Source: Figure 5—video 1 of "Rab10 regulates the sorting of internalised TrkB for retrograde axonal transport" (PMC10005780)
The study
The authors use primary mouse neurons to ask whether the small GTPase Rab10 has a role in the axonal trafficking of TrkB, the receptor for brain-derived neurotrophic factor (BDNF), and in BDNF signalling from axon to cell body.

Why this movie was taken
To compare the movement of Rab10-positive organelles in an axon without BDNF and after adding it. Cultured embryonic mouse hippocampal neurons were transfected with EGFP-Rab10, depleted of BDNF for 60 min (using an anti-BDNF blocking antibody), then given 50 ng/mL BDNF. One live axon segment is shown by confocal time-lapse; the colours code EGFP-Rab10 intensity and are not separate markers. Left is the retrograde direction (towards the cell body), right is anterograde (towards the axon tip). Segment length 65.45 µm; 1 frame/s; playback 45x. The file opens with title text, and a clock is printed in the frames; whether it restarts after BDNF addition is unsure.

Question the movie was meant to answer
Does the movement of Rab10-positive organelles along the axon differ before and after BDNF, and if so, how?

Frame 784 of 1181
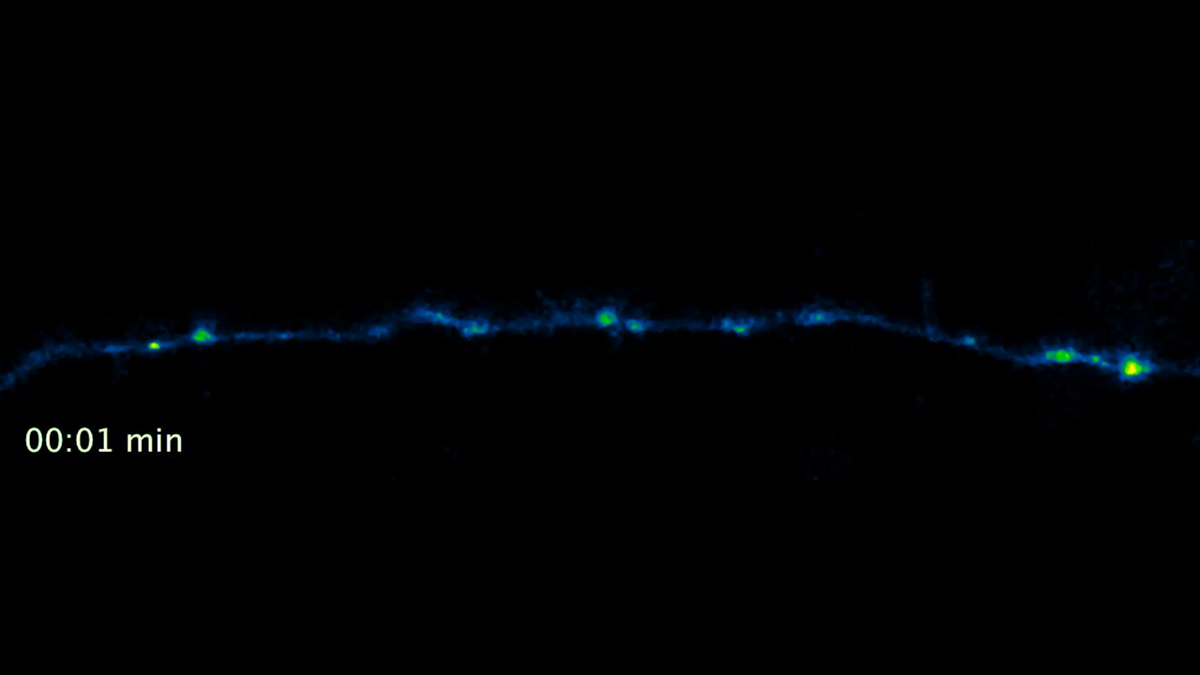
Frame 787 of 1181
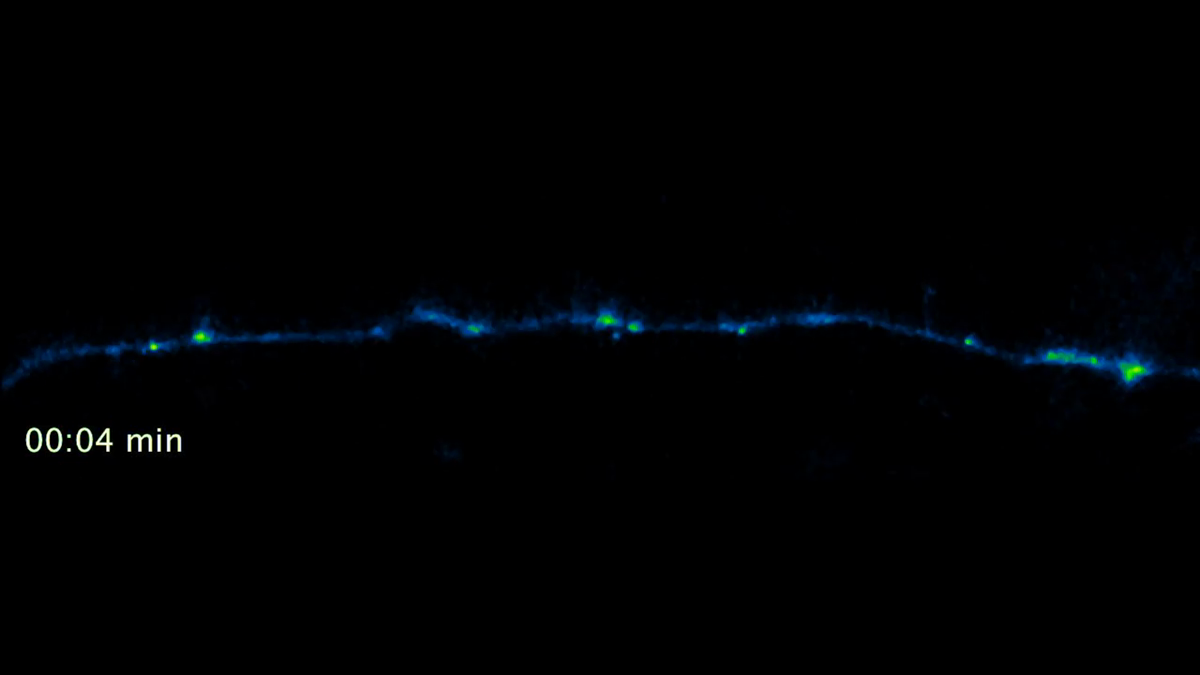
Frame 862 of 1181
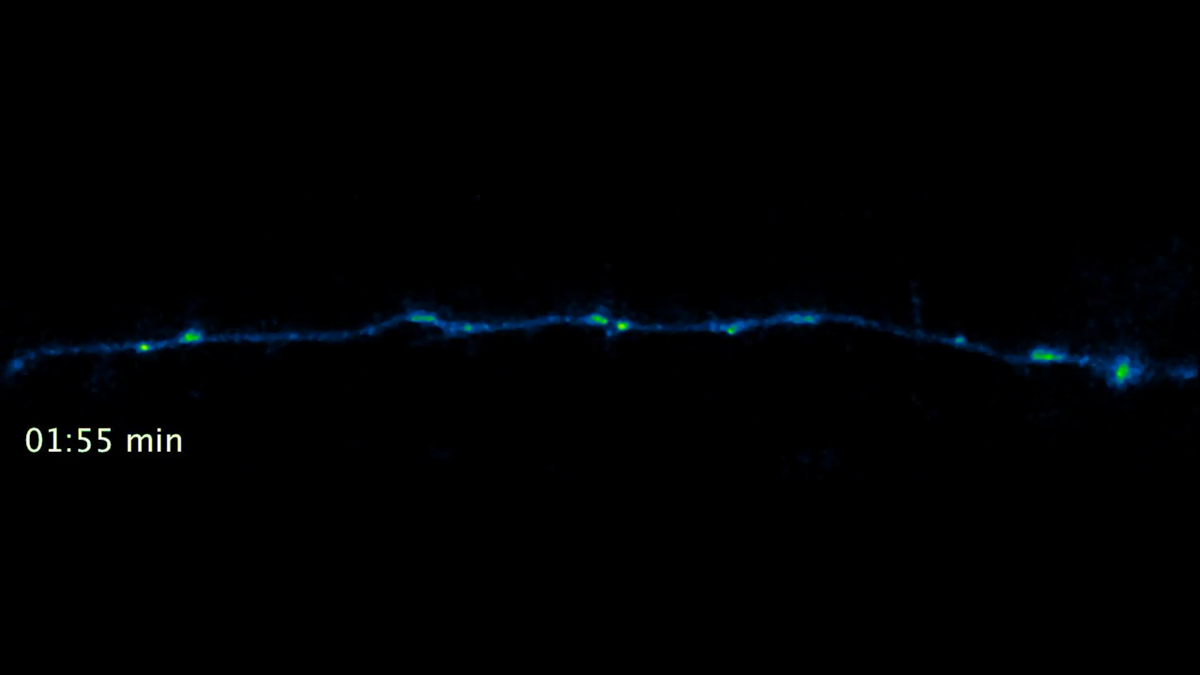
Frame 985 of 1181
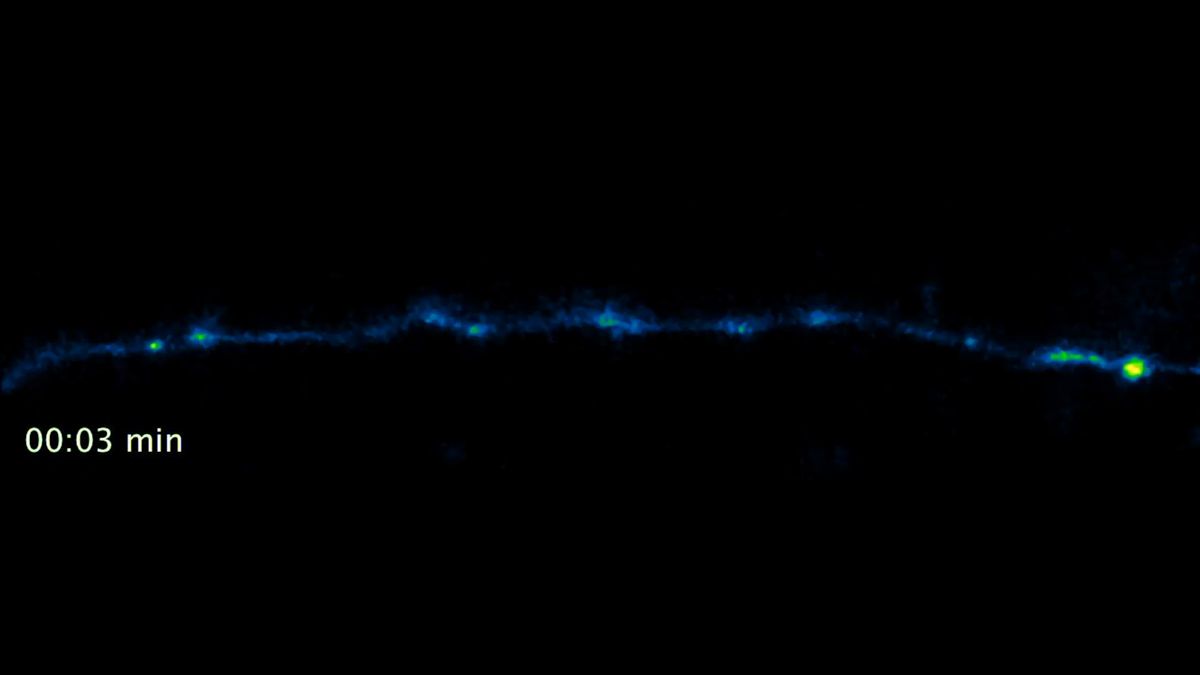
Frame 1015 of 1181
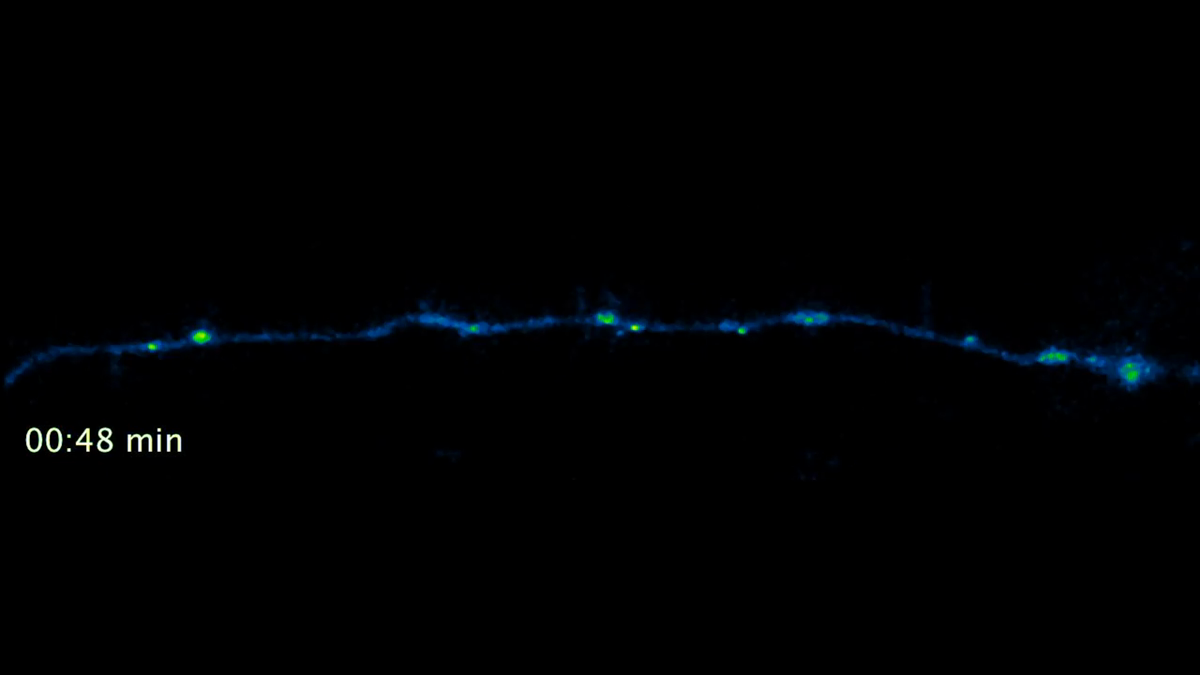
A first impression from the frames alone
The long outward Rab10 carriers enter from the soma side, so BDNF may mobilise an upstream pool rather than reverse local organelles. Seen: two of the three outward runs (about 34 µm at 1.1 µm/s from 02:21, about 19 µm at 0.5 µm/s from 04:06) enter from outside the imaged segment. No parked store visibly launches them, and the last clear long retrograde run fades about 80 s before the first outward one. Inference: at 1.1 µm/s a carrier entering at 02:21 could have been roughly 150 µm upstream when the recording began, so the lag may partly be travel time from a proximal or somatic source. That differs from a local dynein-to-kinesin switch. BDNF was probably added to the whole dish, so either site could respond. This qualifies the summary's statement that BDNF turns the mobile pool.

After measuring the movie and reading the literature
Outward Rab10 carriers first appear near somaward edge
In the one axon filmed, two of three outward-moving Rab10 carriers after BDNF are first seen close to the cell-body end, but the paper's traces of another axon show such starts without BDNF too, so the film does not show that BDNF releases a distant store.

What this film cannot test comes first: BDNF was not restricted to axon or soma, no window was bleached, and there is one axon. The origin of the carriers is therefore unseen.

The first reader proposed that outward Rab10 carriers come from a store nearer the cell body and arrive late because they had to travel. I rebuilt drift-corrected kymographs; each recording is shown twice, so the halves are not replicates.

The core observation stands for this axon. Two of three outward runs after BDNF are first detected near the somaward edge, about 3-5 µm inside. A search limited to that edge finds them above all 20 shuffled controls, and finds nothing above chance before BDNF, although implanted copies of the two runs would have been found 17 and 20 times in 20. This counts against my sceptical reading. Faint carriers could still have been missed: run 1 at 60% brightness was found 0 times in 20. A guided test of run 1's first 200 pixels was also weak.

Two supporting statements do not hold well. Inward movement does not clearly end 80 seconds earlier: a moderate inward track overlaps the first outward run, and clear inward stretches follow. A parked contributor cannot be excluded either: a slow spot fades as run 1 passes and another is left further on, resembling the merging in video 2, though this is one event and significant in only one showing.

The interpretation is not supported, chiefly because of the paper's Figure 5b. In one other axon, by my count of the authors' traces, about ten outward tracks start in the somaward tenth without BDNF. Immediately after BDNF about seven of fifteen or sixteen do, the first almost at time zero. So such starts do not need BDNF and the delay is not general. The two axons differ, and one of each cannot settle it. Geometry permits chance: with uniform starts, two or more of three at the edge has probability 0.11-0.38, depending on run length. The 150 µm is an upper bound on distance, with no lower bound beyond the picture edge. If this segment, like those of Figure 4, lay at least 200 µm from the soma (not stated here), run 1 could not have left the soma after the clock began.

The source scores direction, not start position or delay. The nearest precedent for a recruited upstream supply is NGF-driven outward TrkA, described in PMC5856830. What remains new is an untested possibility: more Rab10 influx from upstream after BDNF. Axon-only BDNF with a bleached window would decide it.

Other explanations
1. BDNF raises influx from upstream axon or soma, with travel delay. For: edge starts only after BDNF in this axon (2 runs vs 0); bath BDNF in mass culture. Against: Fig. 5b starts without BDNF and immediately after it (1 axon); possible distance limit above. 0.15.
2. Local hand-over: run 1 picks up or is launched from the spot at x about 295. For: spot fades, run brightest just beyond, spot left at x about 400, video 2 shows a merging event. Against: 1 event, significant in only 1 of 2 showings of the same data; the edge search traces run 1 back to x=93. About 0.3 that it took part in run 1; compatible with the other explanations.
3. Local motor switch (authors' KIF13B model). For: paper's group direction change and KIF13B data. Against here: no clear outward turn of an organelle seen. Not tested by start position; not exclusive.
4. Artefact of focus, drift or splice. Drift was corrected, the repeats identified. Focus differences between recordings could hide faint pre-BDNF edge tracks: the left-edge signal itself varied less before (SD 4.3) than after (13.2). About 0.1.

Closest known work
Nearest opened: the source, PMC10005780 - same system, same outward shift, soma-side outward tracks plotted with and without BDNF; origin and delay not tested. PMC5856830 (opened) describes others' finding that unliganded TrkA is sent from the soma surface into the axon in response to NGF-TrkA signalling: the same kind of recruited upstream supply, but NGF/TrkA in sympathetic neurons; the primary papers were not opened. PMC6385319 (opened): Rab5/APPL1 endosomes move both ways in mouse hippocampal axons, runs up to about 20 µm; no BDNF switch. Listings only, not opened: PMC5802963 (fly KIF13B orthologue), PMC5427517 (retrograde endosome flux). Deng et al. 2014 known only through the source; two searches did not find it. Left as new: only the untested idea that BDNF raises Rab10 influx from upstream.

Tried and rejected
Second showings as replicates: same acquisition. My earlier statement that run 1's near-edge part is no better than chance: softened, because the edge search finds a track from x=93 (0 of 20 shuffles) while the guided control does not. My earlier statement that two of three at the edge is simply expected: narrowed to probability 0.11-0.38. Outward candidates before BDNF at 507-531: chosen by the search, so their high guided scores are biased; in a check one scored 2.70 against a null maximum of 2.57 (borderline, mid-window), and the near-edge one is not above chance. Launch of run 1 from the parked spot: only suggestive. Videos 2 and 3 as repeats: unsuitable fields.

